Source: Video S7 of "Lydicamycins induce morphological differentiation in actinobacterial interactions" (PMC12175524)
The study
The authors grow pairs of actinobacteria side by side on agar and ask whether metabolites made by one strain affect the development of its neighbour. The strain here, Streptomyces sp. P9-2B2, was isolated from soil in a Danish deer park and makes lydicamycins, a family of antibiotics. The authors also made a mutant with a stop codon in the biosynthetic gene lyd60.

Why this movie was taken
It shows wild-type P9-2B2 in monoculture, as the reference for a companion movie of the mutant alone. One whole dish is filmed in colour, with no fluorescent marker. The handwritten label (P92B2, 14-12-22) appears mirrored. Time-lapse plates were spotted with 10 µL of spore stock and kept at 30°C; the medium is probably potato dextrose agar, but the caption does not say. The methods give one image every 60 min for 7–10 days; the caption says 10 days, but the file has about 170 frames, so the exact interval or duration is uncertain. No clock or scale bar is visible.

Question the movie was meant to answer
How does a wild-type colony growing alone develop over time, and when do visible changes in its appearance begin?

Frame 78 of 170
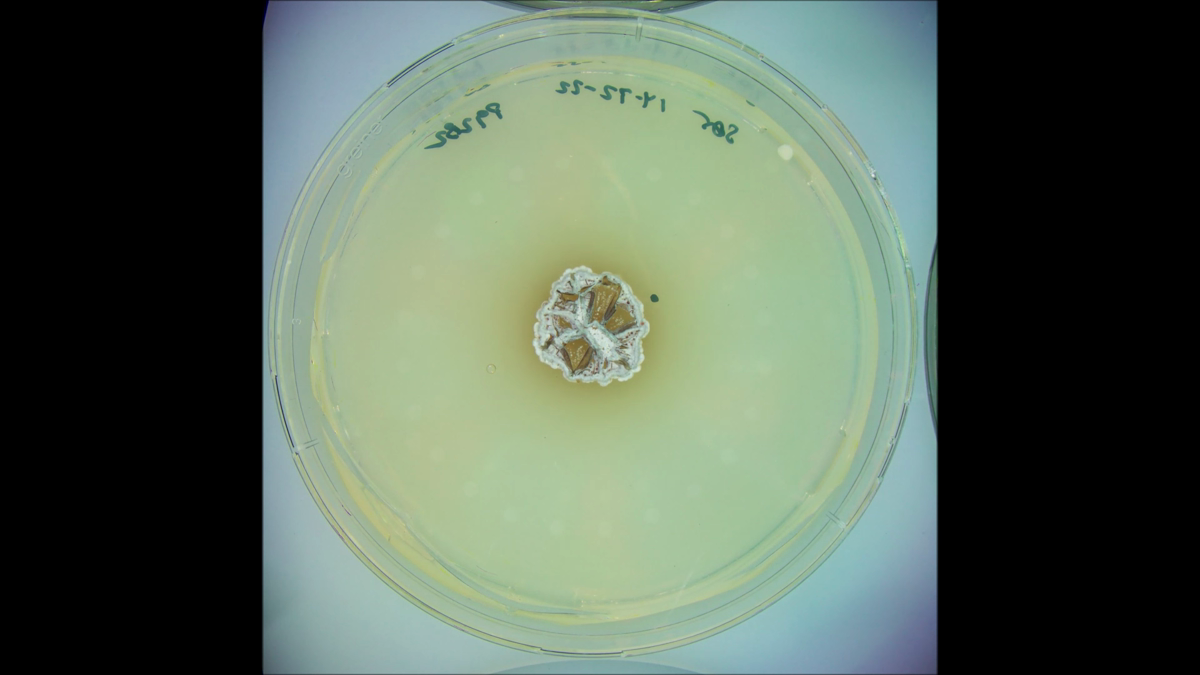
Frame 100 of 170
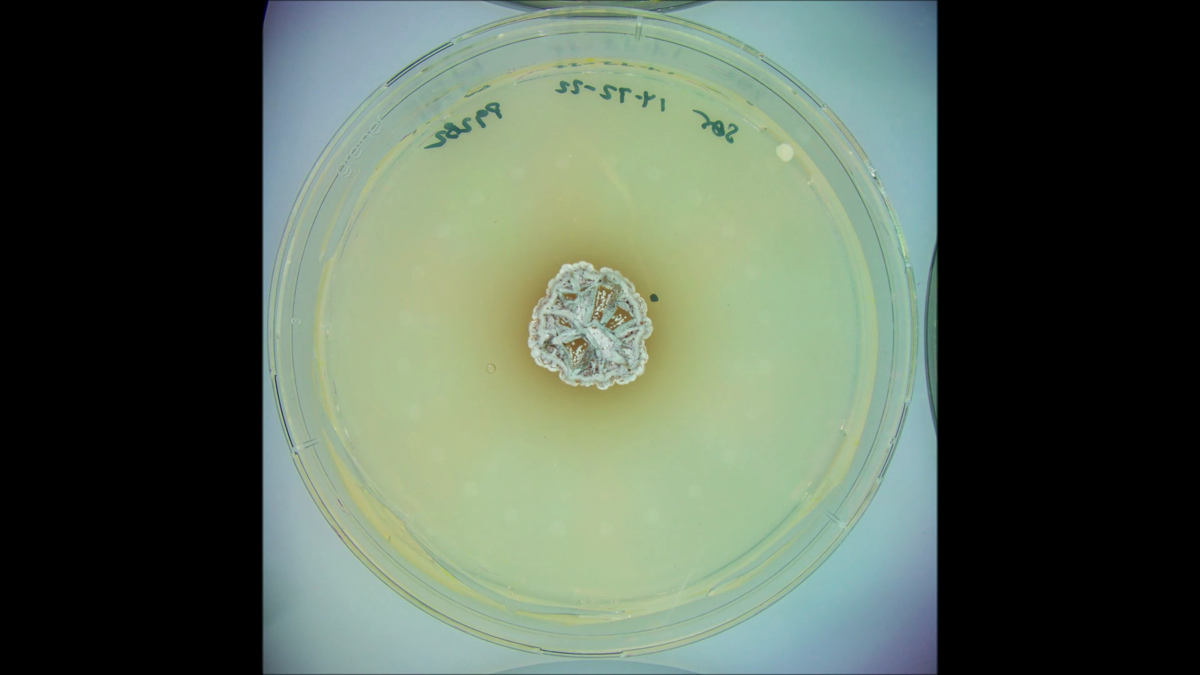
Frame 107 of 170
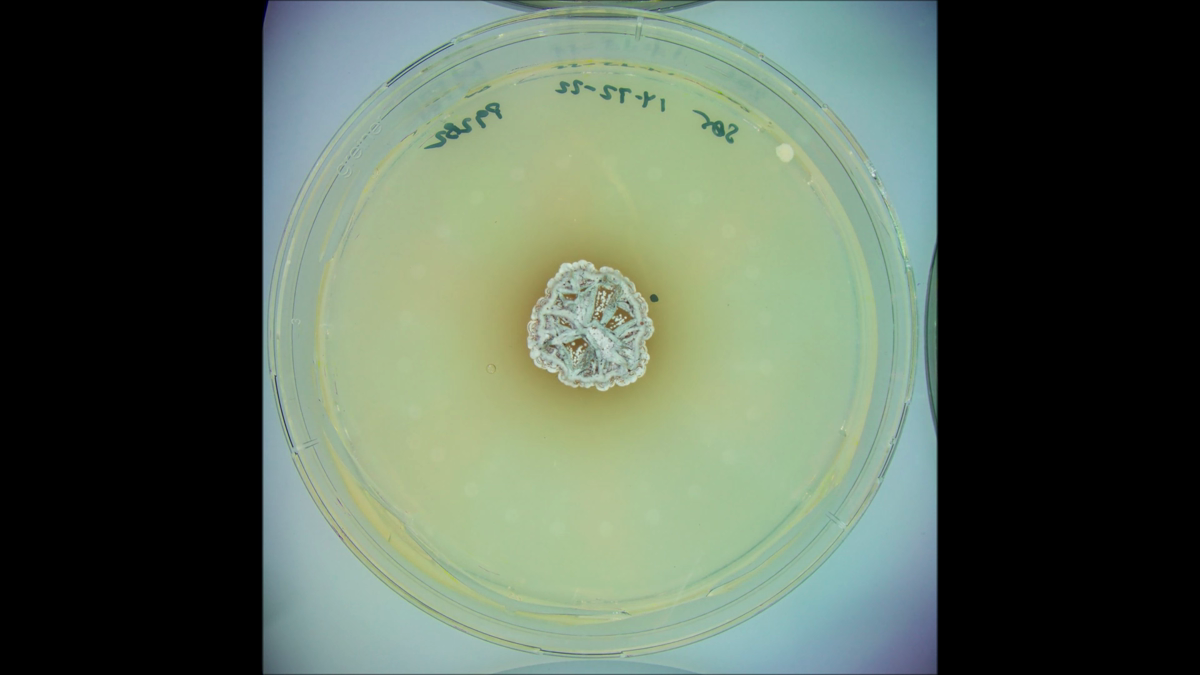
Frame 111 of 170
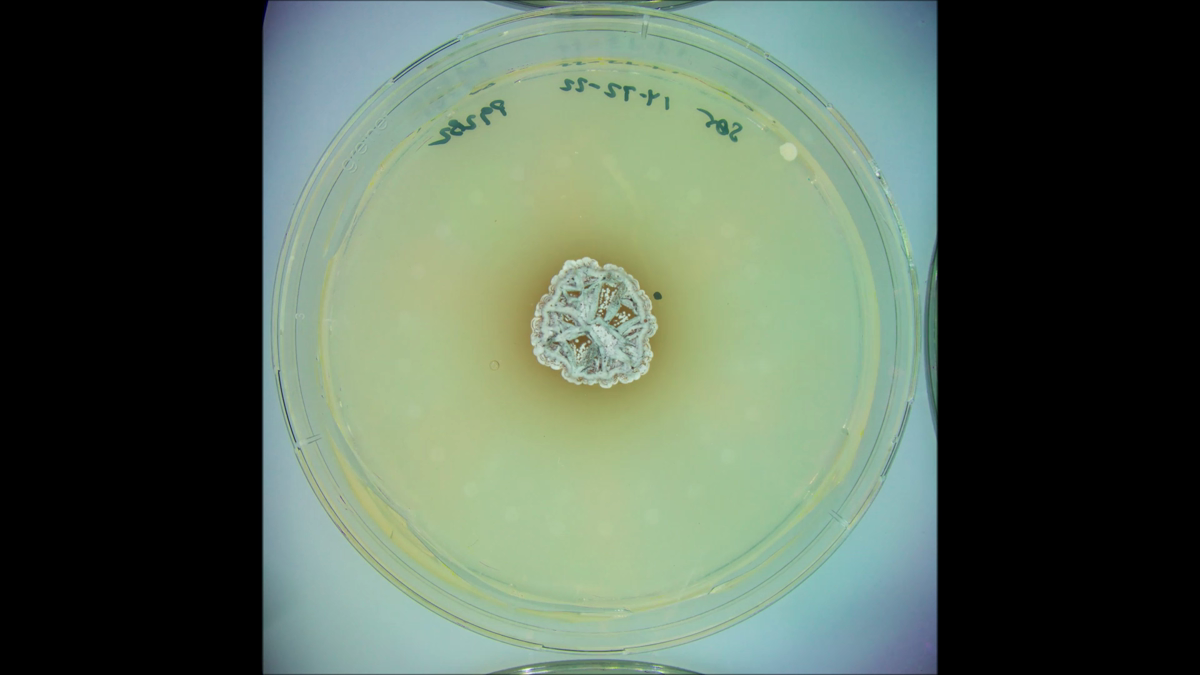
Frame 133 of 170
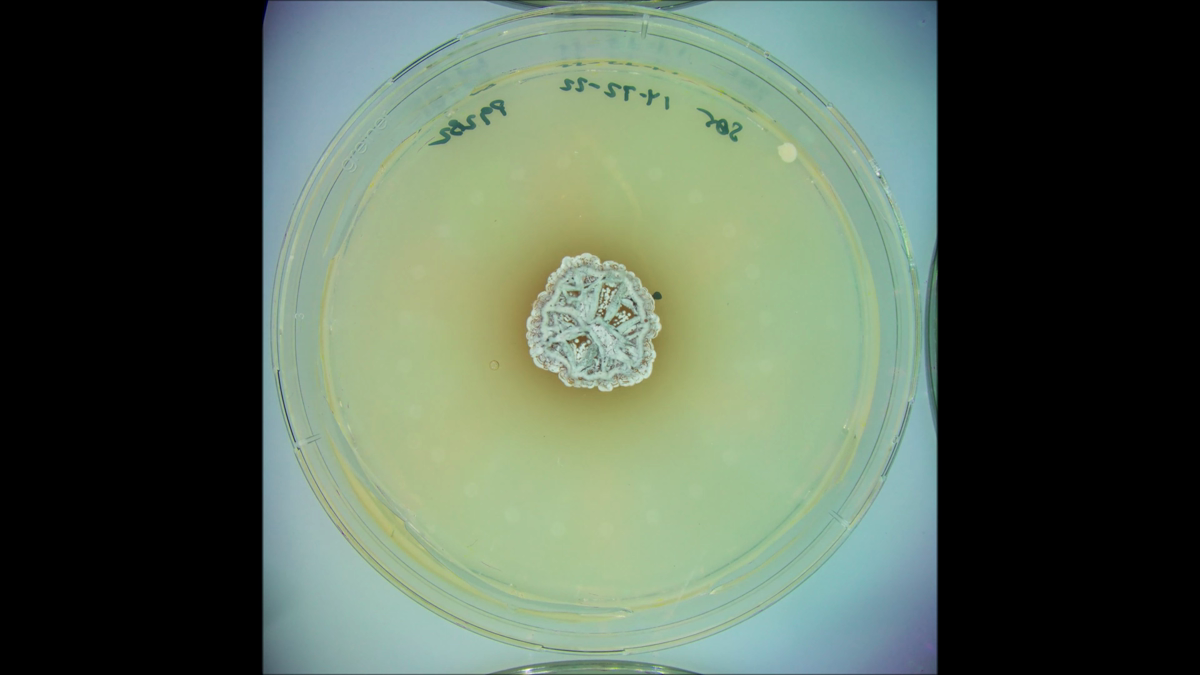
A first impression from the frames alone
Exposed torn faces resurface with pale growth after a long lag that differs between holes of nearly the same age. Seen: the upper and lower holes open in the same frame, but the upper flaps lose their reddish brown from about frame 74 and the lower flaps brighten clearly only after about frame 94; both level off by about frame 145. Known: aerial hyphae normally arise from substrate mycelium at an air interface. Inference: hyphae inside or under the mat seem to stay alive and competent and to raise aerial hyphae once exposed. The difference in timing suggests local control by moisture, nutrients or the state of the mat. Settling spores, drying or pigment loss could contribute.

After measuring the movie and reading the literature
Torn colony faces slowly turn pale again
In one colony of a soil bacterium, all six brown torn faces outlined turned pale again after a delay, but a large difference in delay between its two main holes was not confirmed.

What is missing comes first: the movies contain no killed mat, no microscopy and no stain. That the pale layer is aerial hyphae is therefore inference.

As this Streptomyces colony ages, its mat tears. Three cracks form at about frames 12-22, before the surface whitens. Two large holes open between frames 55 and 56, and a third by frame 58. Reddish-brown strips border them, apparently the inner side of the mat.

The first reader said these faces become pale again after a long lag, and that the lag differs between holes. The first part holds in this colony: 6 of 6 outlined faces paled. Some turn mottled grey first. On five of them colour crosses a fixed threshold at frames 86-99, and brightness is 95% complete by frames 118-135. Drift, repeated frames and illumination are too small to explain this.

The second part is not established. Pixel onsets pair closely: 81 and 92 in the upper hole, 83 and 92 in the lower. Other measures put the upper hole 3-8 frames earlier, about as much as faces of one hole differ from each other. The reported gap of 20 frames appears only when small early and late patches are compared.

Older tears give a partial control. All 8 dark crack regions followed stayed brown while the top surface whitened, then paled at roughly frames 60-80. They led the new faces by about 20-25 frames although opened about 35 frames earlier. Exposure may set part of the timing, and a colony-wide growth phase may set the rest. White specks also grow on all three hole floors, so remnants or spores regrow there.

Repetition is limited. In Video S1, 2 of 4 sampled points in one colony browned and recovered, but in the middle colony one hole stays dark and some faces remain pink for a long time. S3 was not measured, and S5 and the mutant S8 cannot test it.

The likeliest explanation is ordinary: living mycelium newly exposed to air makes aerial growth, helped by growth from the rims. The share of each is unknown. One face (LR) fits rim overgrowth weakly; UR and the top face run the other way. Drying and settling spores are not excluded.

The paper uses this movie to date first aerial growth; Fig 4B shows a brown gap at day 4 and a mostly pale colony at day 7. The nearest known case is regrowth and aerial hyphae at phage plaque edges (PMC10117723). What remains new is small: delayed paling of torn faces, cause untested.

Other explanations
Rivals overlap, so percentages do not sum to 100.
1. Rim overgrowth and mat folding over the faces (30% as main cause; likely contributes). For: rims thicken and dark area in the upper window falls from 1343 to 243 px, f67-f115; face outlines shift. Against: mottles in mid-face; no overall correlation of onset with distance from pale mat (rho -0.06, p 0.12). Mixed by face: UR -0.66 and top -0.46 (farther is earlier), LR +0.21, p 0.005, as overgrowth predicts.
2. Settling spores that coat or germinate (15%). For: specks on all three hole floors; one pale spot far from the colony, near the label, is present by frame 55 and later larger (a check and supplied frames), possibly a satellite colony or contaminant. Against: a mere coat would not obviously need a lag.
3. Drying or pigment loss (15%). For: brown pigment spreads into the agar throughout. Against: faces darken first, then brighten with new texture. Untested without killed mats.
4. Colony-wide second growth phase (30%). For: lobed rim growth and floor specks begin at about f60-75; old faces pale at 60-80, near the start of recovery on new faces (77-95). Against: threshold times differ by about 20-25 frames between old and new faces.
5. Imaging artefact (<3%): too small.

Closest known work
Nearest: PMC10117723 (opened in passages). Streptomyces regrows into phage plaques and forms aerial hyphae at their edge; plaques shrink from 42 h and aerial hyphae rise from about 66 h. Same: a gap bordered by mycelium that later regrows and makes aerial hyphae. Differs: phage lysis, not tearing. Left as new: delayed paling of mechanically torn faces, seen in one colony, with cause untested.
PMC1249576 (opened in passages): death and regrowth waves in S. antibioticus, surviving segments growing as islands. Same: regrowth from survivors. Differs: undisturbed, earlier.
PMC9208754 (opened in passages): buckling and delamination of Pseudomonas biofilm; detachment only.
PMC3610822 (search result only): second mycelium goes on to form aerial mycelium.
No resurfacing of torn Streptomyces faces was found in 6 searches, which cover only open papers by title and abstract.

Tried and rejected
Claimed 20-frame difference between holes: not confirmed, though several measures make the upper hole 3-8 frames earlier. Simple inward front from pale mat: no overall correlation, mixed between faces. Strict fixed lag and strict colony-wide clock: neither fits exactly. Automatic face mask leaked into hole floor; hand polygons replaced it, and they are subjective. One S1 'mat' point fell on agar and was discarded. S1 brightness ratios use a mat patch that may itself change, so B-R is preferred. Radial test stopped with an error before LL and LR. Colony-area threshold jumped at f86-92 and was not used. S3 crops were off-centre and frame 110 has a colour glitch.

